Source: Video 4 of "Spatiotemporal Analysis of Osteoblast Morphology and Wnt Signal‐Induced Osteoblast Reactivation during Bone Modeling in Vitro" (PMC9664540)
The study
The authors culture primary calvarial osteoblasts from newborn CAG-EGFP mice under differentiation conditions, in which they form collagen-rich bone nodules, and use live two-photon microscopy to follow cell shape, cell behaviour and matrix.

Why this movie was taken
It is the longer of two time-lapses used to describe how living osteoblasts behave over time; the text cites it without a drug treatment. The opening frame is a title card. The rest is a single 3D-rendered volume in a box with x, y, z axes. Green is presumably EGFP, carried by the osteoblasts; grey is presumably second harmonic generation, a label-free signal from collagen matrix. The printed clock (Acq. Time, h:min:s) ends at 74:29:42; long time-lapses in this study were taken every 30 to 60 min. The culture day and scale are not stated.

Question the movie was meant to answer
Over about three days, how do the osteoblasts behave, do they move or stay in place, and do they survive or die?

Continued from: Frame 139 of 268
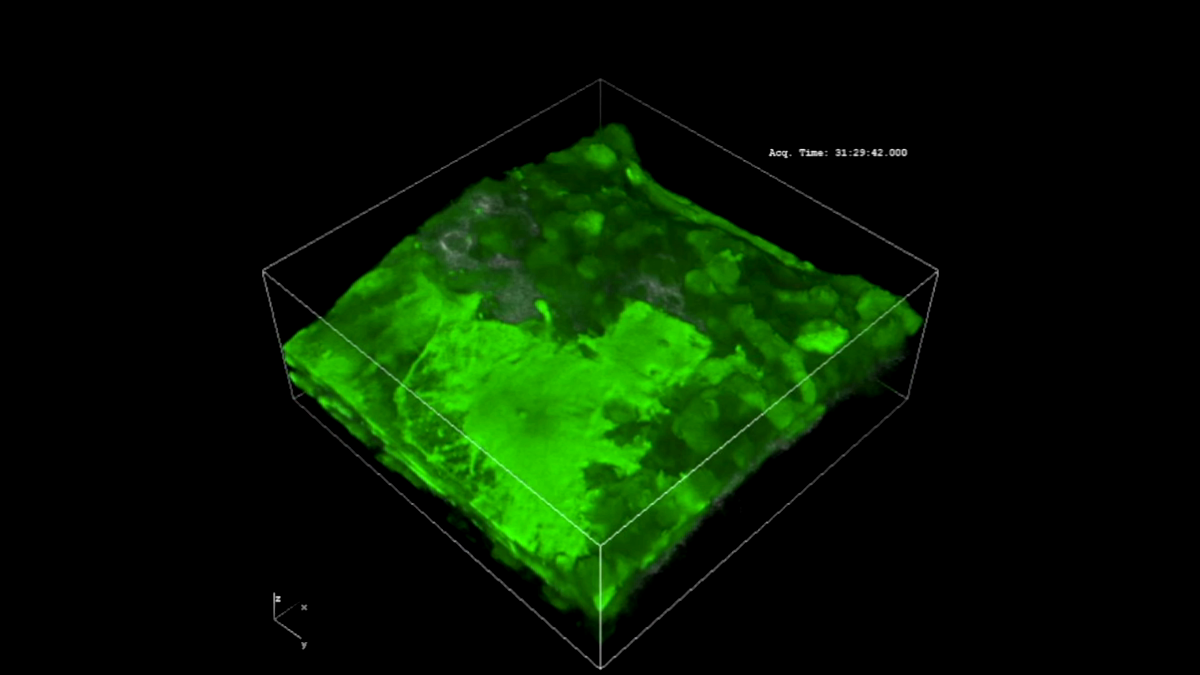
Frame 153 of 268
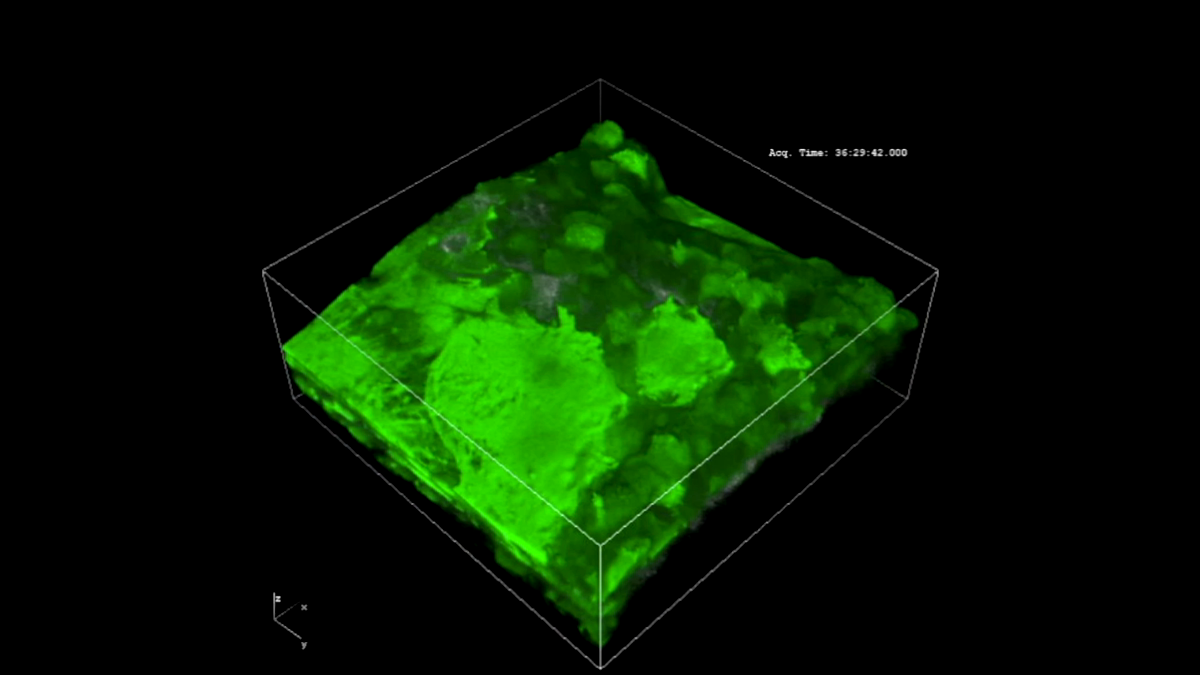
The large expanse separates into visible units, which strengthens the case that it is a coupled group rather than one giant cell. A slit marks its upslope lobe at 32.5 h, only a narrow contact remains by 33.5 h, and by 35.5 h a gap separates a compact, spiky-edged cell. It holds its bright EGFP and place, so this is probably contact release under actomyosin tension, perhaps with cadherin junctions giving way. Division is unlikely, since no rounding comes first, though a thin connection across the gap could go unresolved.

The remaining expanse rounds up its outline. Its deep fingers are lost by 33.5 h and its front-corner margin retreats, while the lacework on the cut side fills in from 34.5 to 36.5 h behind a smooth, convex edge. That favours renewed lamellipodial spreading over leftover retraction fibres. From the cut-side corner another bright sheet spreads toward this edge, leaving a darker strip with strands between them at 36.5 h. The knobbed stalk shrinks to a small isolated bead by 32.5 h, then vanishes, fitting late adhesion release.

The collagen ring keeps its place as a ragged cell appears beside it, so nearby cells move while this matrix stays put.

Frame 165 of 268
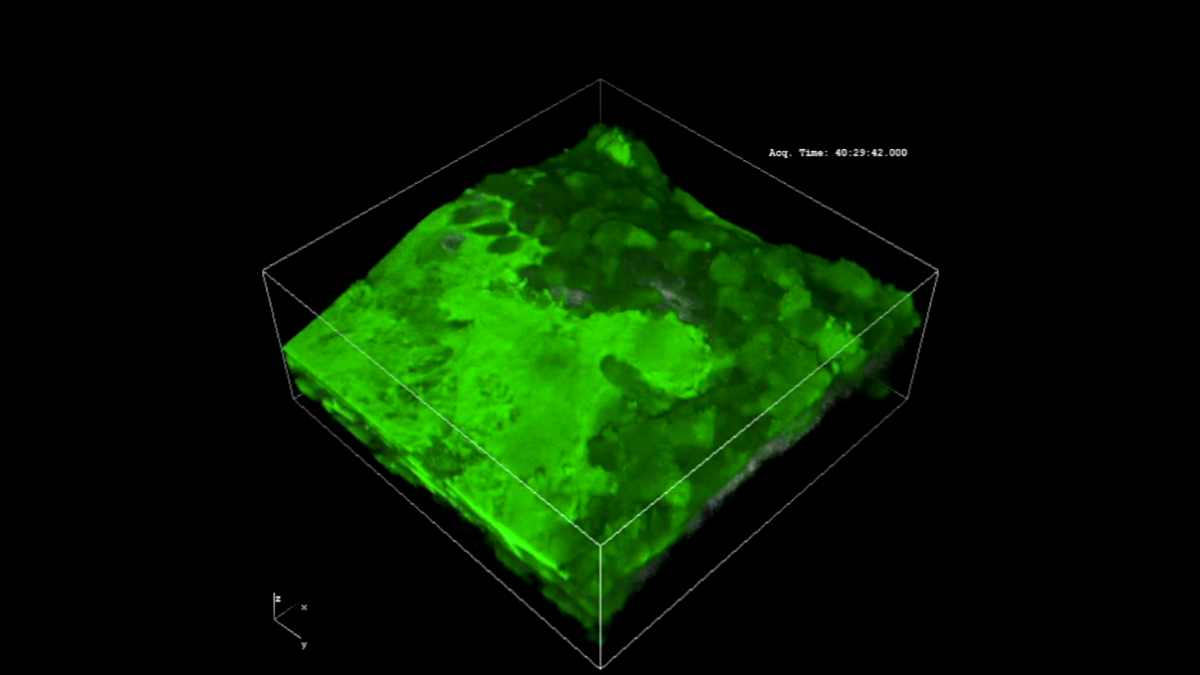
The superficial osteoblasts rejoin into a wider sheet, so the separation that ended by 35.5 h was reversible. The compact, spiky-edged cell and the expanse both reach into the gap between them. They touch through a narrow point at 38.5 h, the contact is a broad bridge by 39.5 h, and by 40.5 h only a rounded notch remains. Cadherin contacts probably re-form as lamellipodia overlap; fusion is not shown.

On the cut side, the expanse also merges in outline with the sheet spreading from the corner. Its smooth edge there breaks into strands by 37.5 h, and bright cover runs almost unbroken across the former strip by 39.5–40.5 h. Joining at both margins, more than growth of one cell, probably accounts for the wider cover.

Upslope, the ragged cell beside the collagen ring sends out finger-like processes from 37.5 h. By 40.5 h these join a bright sheet enclosing smooth oval windows, probably gaps left as protrusions met around other cells. The ring keeps its place while cell cover closes around it. The expanse's margin facing the smaller cells retreats from 38.5 h. No cell is clearly seen to die.

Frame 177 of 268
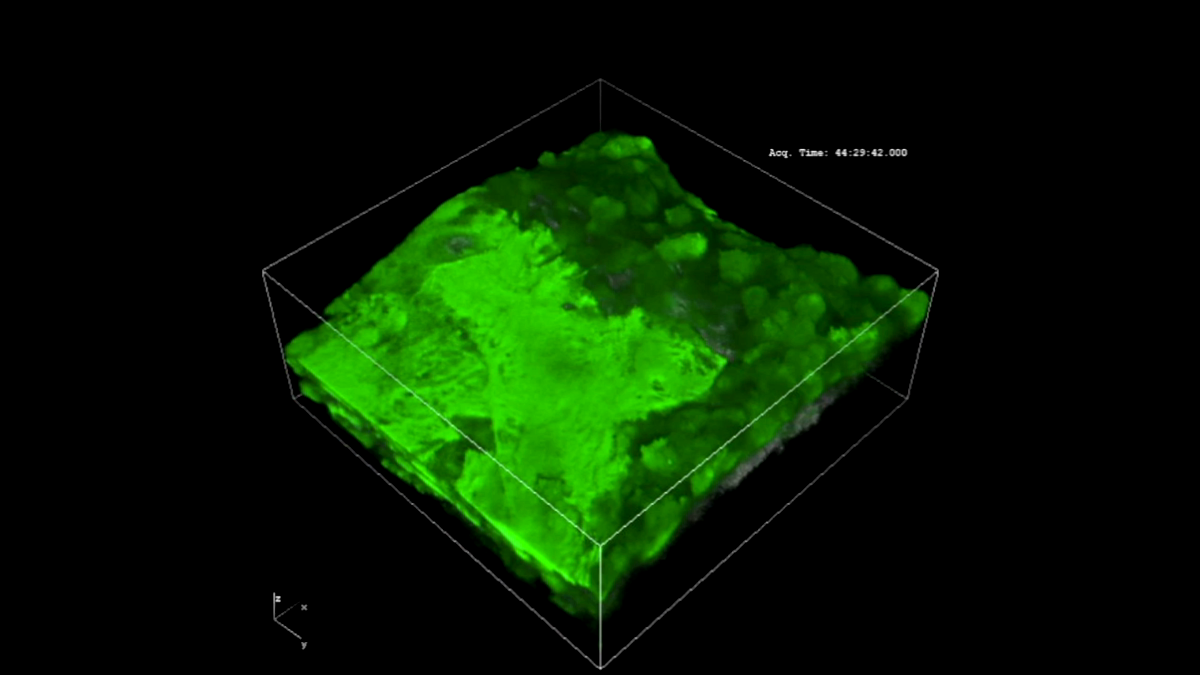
The large expanse closes the last notch between its parts within an hour, then pulls itself into a star-shaped sheet. The notch is gone by 41.5 h, leaving one smooth concave margin, and the former spiky lobe draws out to a point by 42.5 h. By 43.5–44.5 h a straight edge appears on the cut side, with a dark gap in cell cover opening beside it. Straight or inward-curving edges between pointed tips suggest actomyosin cables under tension between adhesions; tight junctional coupling is likely, but fusion is still not shown. An arm also broadens toward the front corner, so protrusion continues alongside this tension.

Upslope, the oval windows are replaced by parallel strands at 42.5 h, then by a ragged margin, so that cover was short-lived. The collagen ring stays in place while the bright sheet reshapes beside it, again separating mobile cells from stable matrix.

Many smaller superficial osteoblasts become domed by 44.5 h. The earlier doming reversed, so this alone does not indicate death.

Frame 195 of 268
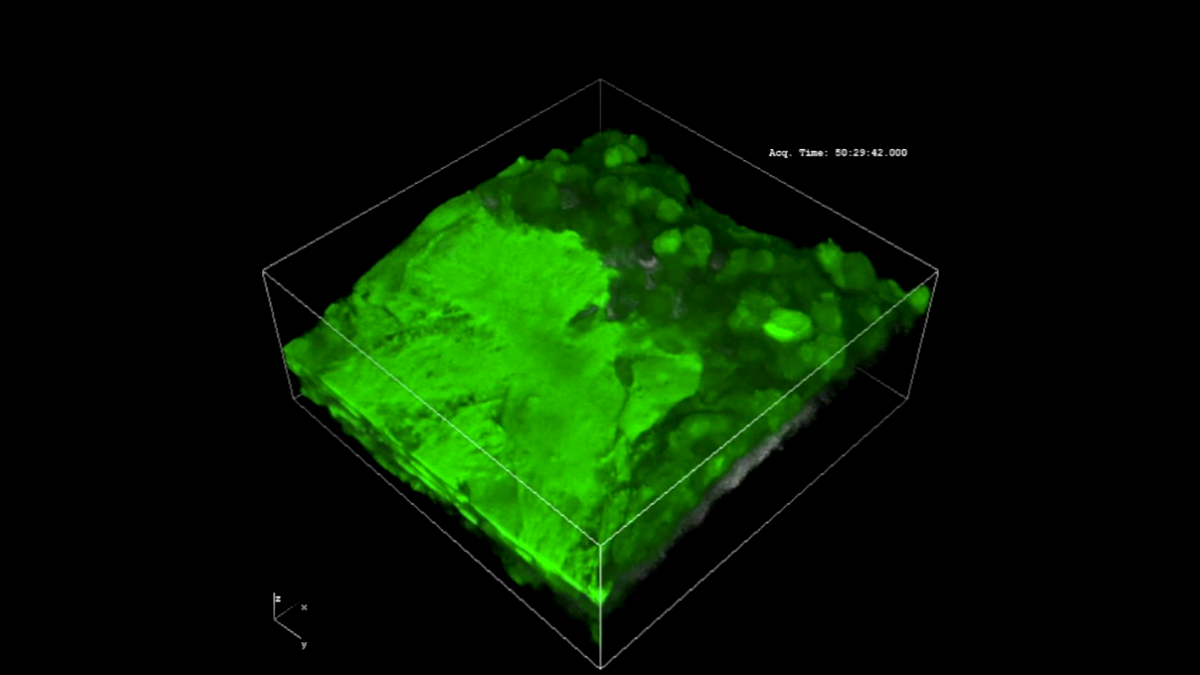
The large expanse closes its cut-side gap while one part of its opposite arm becomes separately outlined. By 46.5 h the straight edge has become a smooth concave arc beside a wide, dim area. By 48.5 h only a small oval opening remains, bordered on the cut side by a toothed margin, and by 50.5 h bright cover is almost continuous, with rows of small pits. The neighbouring sheet probably spread by lamellipodia to meet the tensed arc, with junctions re-forming.

On the arm facing the smaller cells, a slit at 46.5 h becomes a hole and groove, outlining a wedge-shaped cell by 50.5 h. This again favours coupled cells over one giant cell.

Upslope, fingers merge into a rounded lobe, and the collagen ring fades from view beneath spreading cover, so matrix loss need not be inferred. On the flank, one osteoblast can be followed from hour to hour: it is beaded at 46.5 h, becomes a smooth, compact body an hour later, and by 50.5 h has crept about one cell width toward the expanse with its EGFP intact. The beads were therefore probably blebs. In a faster recording from this study, blebs on rounded cells grow and retract within about half a minute, so beading alone does not mean apoptosis.

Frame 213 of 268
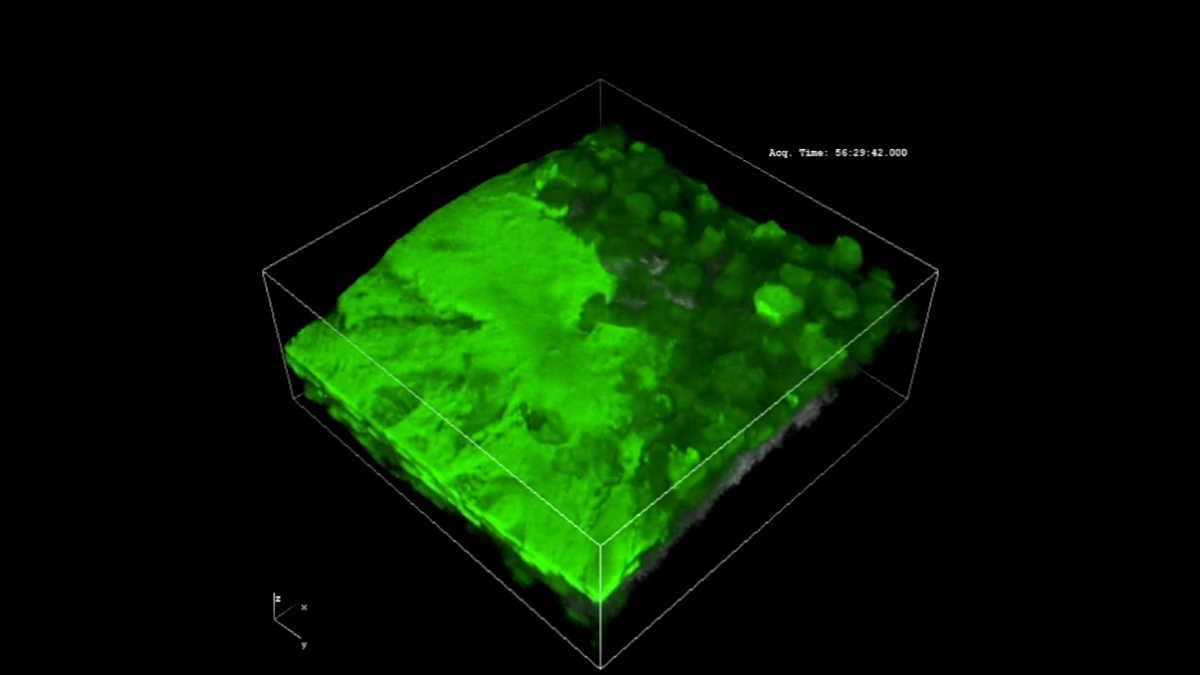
The expanse advances toward the summit while giving up ground on the side facing the smaller cells. Upslope, its margin bears fine fingers at 52.5 h, then becomes a broader, smoother sheet that reaches farther up by 56.5 h, as expected if lamellipodium fills in behind exploratory protrusions.

On the opposite arm, the wedge-shaped cell loses its separate outline: the hole beside it is gone by 52.5 h, its edge frays, and by 56.5 h only a ragged margin and small bright pieces remain there. It probably rejoined its neighbours before the arm contracted, leaving retraction remnants; fragmentation is possible but not shown. Within the sheet, a dark hollow enlarges into a sharp-edged opening by 54.5 h and is largely covered again an hour later, while a separate rounded opening forms beside it by 56.5 h over dimmer cells. Cover therefore opens and heals within hours even inside the group.

Collagen patches hold nearly the same place beside the moving margin. The compact bright cell on the flank shifts upslope by less than its own width while rounding from an oval into a domed polygon. Because the patches barely move, this looks like slow crawling over the matrix, not drift. It keeps its EGFP, so its compaction was not rapid death.

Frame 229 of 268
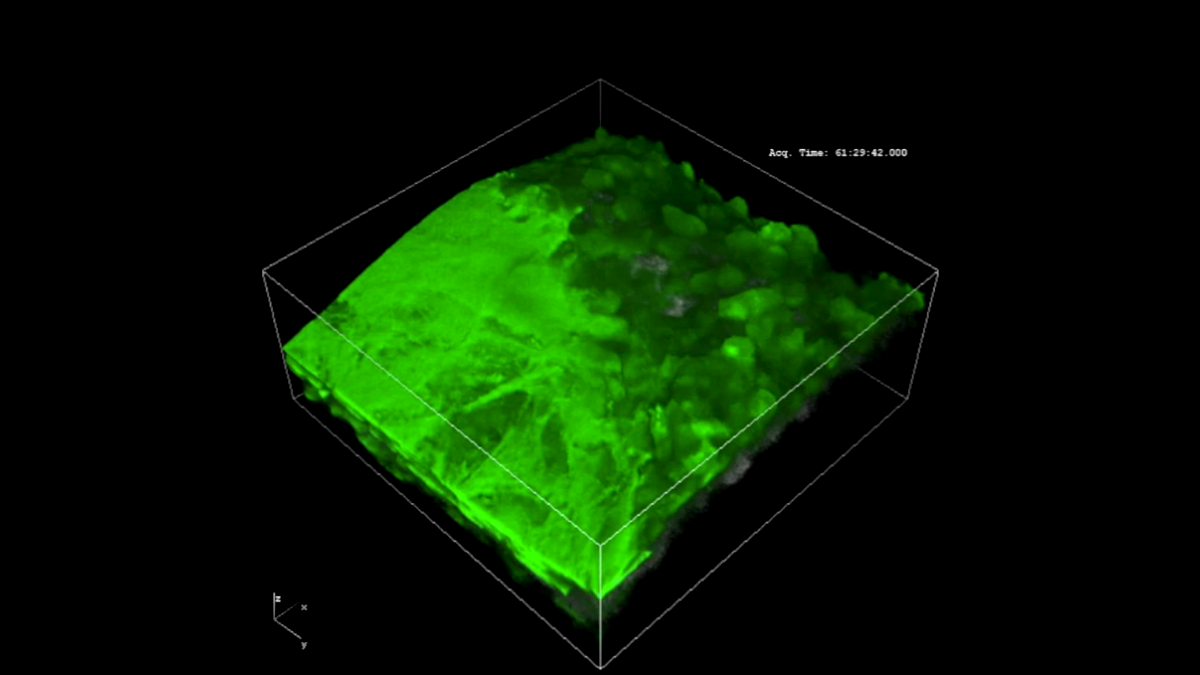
The large expanse first seals its openings, then comes under tension on the cut side while losing ground upslope. The rounded notch in its margin and the hollow within the sheet close by 58.5 h, probably by lamellipodia spreading inward, and the slit nearer the cut side widens into an oval gap before closing by 61.5 h. From 59.5 h, straight ridges emerge across the cut-side area, and by 61.5 h they bridge a dimmer hollow, suggesting actomyosin bundles strung between adhesions as cover thins; overlapping narrow cells could look similar. The margin nearest the summit becomes ragged and recedes, so its earlier advance was partly temporary, while a pointed lobe broadens toward the smaller cells.

The compact flank cell persists, spreading from a dome into a broader profile, so its rounding was reversible. Another rounded bright cell nearer the front corner appears at 60.5 h but is not clearly traceable an hour later. Neighbouring collagen patches largely keep their places, their outlines varying as cell cover shifts.

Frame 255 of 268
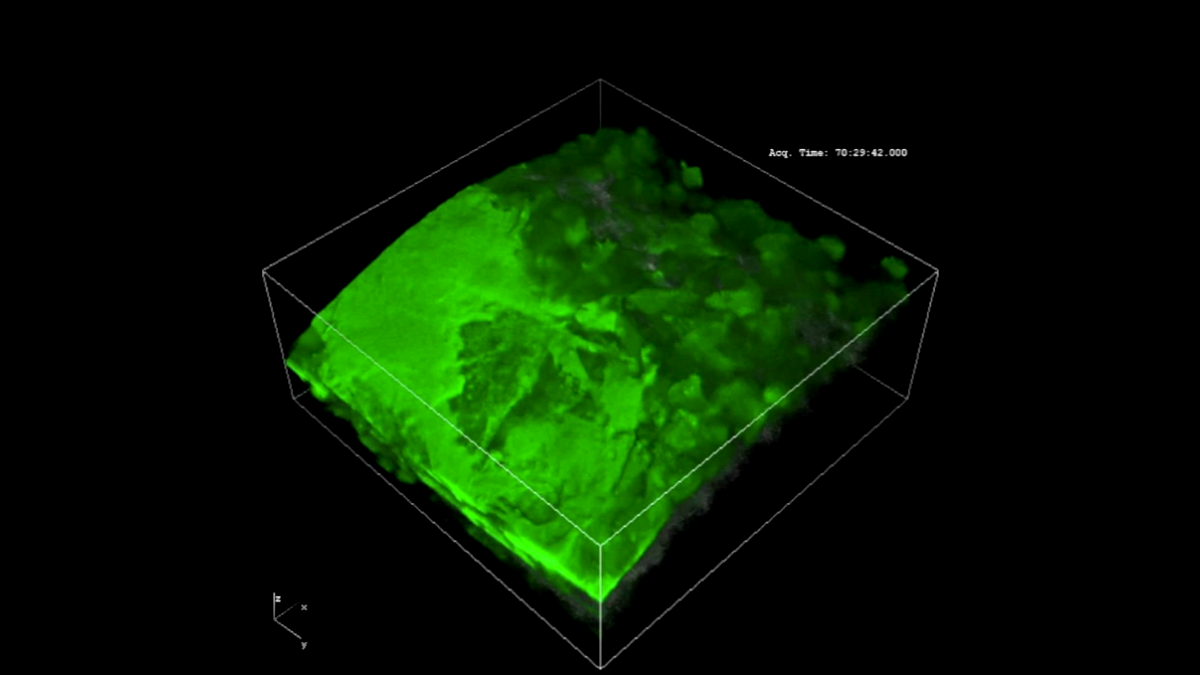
The expanse splits along its tension lines, and its cells rearrange around the opening. The ridges strung across the cut-side hollow soften and are gone by 64.5 h; by 66.5 h a sharp sheet edge faces a dark gap dotted with small beads. Actomyosin bundles probably lost their anchorage and recoiled, leaving retraction remnants. Across the gap, an angular bright patch keeps its EGFP and roughly its position, again favouring distinct cells within the group.

Protrusion answers quickly. A pointed upslope lobe at 65.5–66.5 h becomes an arm by 68.5 h, curving around the gap toward the angular patch, and by 70.5 h a thin strand crosses the hollow. The gap remains open, unlike earlier ones.

Upslope the sheet recedes. A collagen patch near the summit, faintly visible from the start of this interval, becomes clear by 68.5–70.5 h while keeping its place, and patches lower down become hard to recognise. Changing cell cover explains this better than matrix moving upslope, though some deformation is possible. Along the far flank, a few rounded cells stand out as the surface around them lowers. One near the back edge protrudes from 62.5 h and by 67.5 h appears cut off from the tissue by a dark gap, yet it stays nearby and keeps its EGFP, so it is probably detaching but still tethered.

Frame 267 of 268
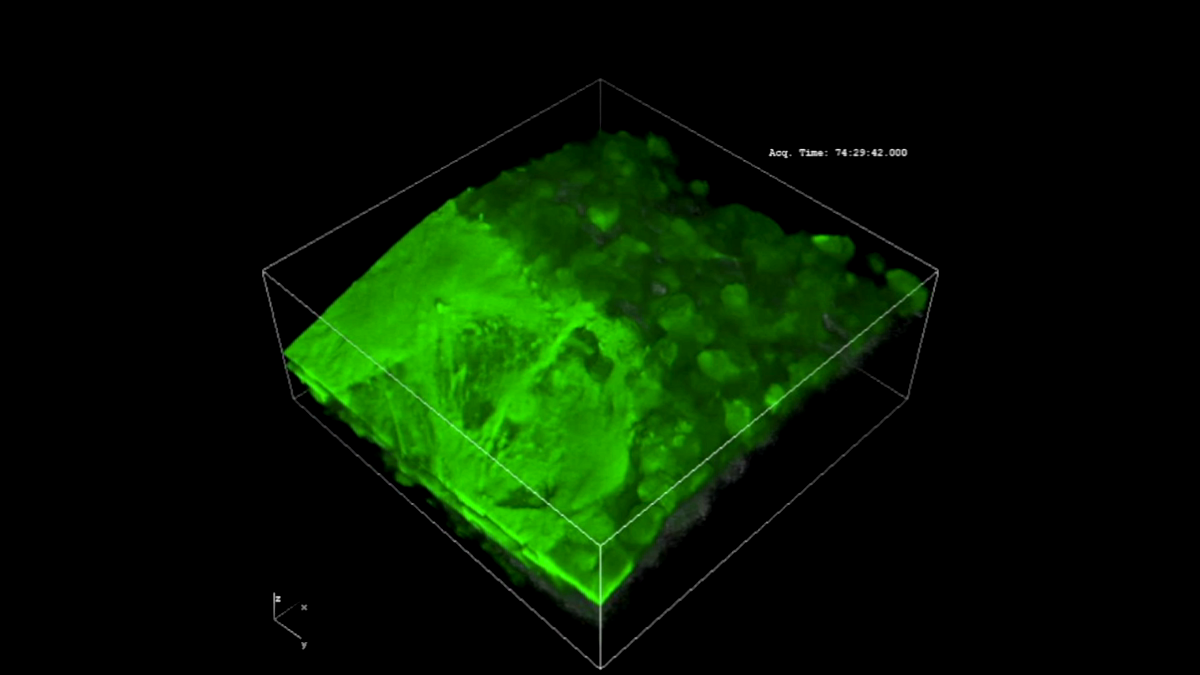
The osteoblast group knits itself back together around the split, while still under tension. The angular patch broadens and joins the cells toward the front corner by 71.5 h, and the curved arm meets it to form a continuous rim by 72.5 h. The opening inside that rim narrows to a small notch by 74.5 h, probably through lamellipodial spreading and renewed cadherin contacts. The larger gap closes more slowly: parallel strands cross it from 72.5 h, and by 74.5 h straight ridges run past it to the cut side, fitting actomyosin bundles between adhesions.

The margin nearest the summit keeps receding. Bright beads appear on a smaller cell beside the rim at 72.5 h, then become fewer and dimmer; blebbing, retraction remnants or apoptotic fragments could explain them. The rounded cell standing off the far flank shrinks and dims by 74.5 h. It may be dying or being shed, but it has not vanished, and tilting or partial clipping could also shrink its profile. Many neighbours end domed but retain EGFP.

Over three days, superficial osteoblasts repeatedly spread, contract, separate and rejoin, while deeper layers stay comparatively settled. Most of the tissue keeps EGFP, and no death is followed unambiguously, though hourly sampling and hidden cells could conceal some.

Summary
The nodule behaves as a mobile, mechanically active cell sheet over a more settled interior. Osteoblasts probably spread by actin-driven protrusion, contract by actomyosin, and hold matrix and neighbours through integrins and cadherins; none of these molecules is labelled. The large EGFP-bright expanse widens through the first day, reshaping its lobes by 11.5 h, then fraying and resealing its upslope margin at 19.5–22.5 h. By 31.5 h it has retreated, exposing collagen patches and a ring around a cell-sized dark centre. One unit separates by 35.5 h and reconnects by 40.5 h, as a second sheet merges from the cut side, favouring a coupled cell group over one giant cell. Tensed, straight edges appear at 43.5–44.5 h, and bright cover is widest near 56 h. After ridges form from 59.5 h, a persistent gap opens by 66.5 h and is partly bridged by 74.5 h. Smaller superficial cells repeatedly dome and flatten, and one near the summit probably divides at 24.5–25.5 h. Layers along the cut side largely keep their arrangement, and most tissue retains EGFP.

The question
The movie answers partly. Superficial osteoblasts do move: margins of the expanse advance and retreat over many hours (frames 79, 139, 195, 267), and contacts open and re-form (frames 139–165 and 229–267). Much of this is reshaping in place. One flank cell, followed hourly from 46.5 to 57.5 h (frames 183–217), creeps between one and two cell widths, and past 50.5 h it moves clearly more than nearby collagen; longer migration is not established. In other calvarial cultures, late osteoblasts slow from 4.8 to 0.7 µm/h as nodules mature (PMC6759523), but without a scale this nodule cannot be placed on that range. Deeper layers look more stationary, but are partly hidden. Most cells survive: EGFP persists to 74.5 h, and rounded or beaded cells often respread. Faster imaging in this study shows blebs that come and go within half a minute, so beads are weak evidence of death. Vanished rounded cells (frame 55) and a detached cell that shrinks and dims (frames 247–267) leave individual deaths possible. Hourly sampling and no death marker prevent a count.

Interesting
1. A smooth sphere near the summit becomes two touching cells within an hour (frames 117–127). I think this is a division, but an uncovered neighbour could mimic it. Late, Dmp1-expressing osteoblasts were almost never seen to divide in similar cultures (PMC6759523), so a less mature cell is likely. A histone label with a Dmp1 reporter would test this.

2. The flat, bright expanse differs from the domed cells beside it throughout. It could be a lining-cell-like layer or less differentiated cells. I am confident about the shape difference, unsure about identity. Mosaic membrane labelling would count its cells; osteocalcin and Runx2 staining, with dye transfer, would test identity and coupling.

3. Straight ridges precede the late split (59.5–66.5 h), suggesting that tension breaks cell contacts. The order is fairly clear, the cause uncertain. Live actin imaging, laser cuts and low-dose blebbistatin would test it; recoil at a cut ridge and fewer splits would support tension.

4. Collagen signal along the lower flank rises about tenfold, from near background in the first ten hours to a peak around 51–58 h, then falls to roughly half. Fibril accumulation could contribute to the rise, but the fall shows that cell cover, tissue shape or viewing depth also sets what is seen; I hold deposition only weakly. Depth-corrected second harmonic measurements in raw sections, with and without blocked collagen synthesis, would separate these explanations.

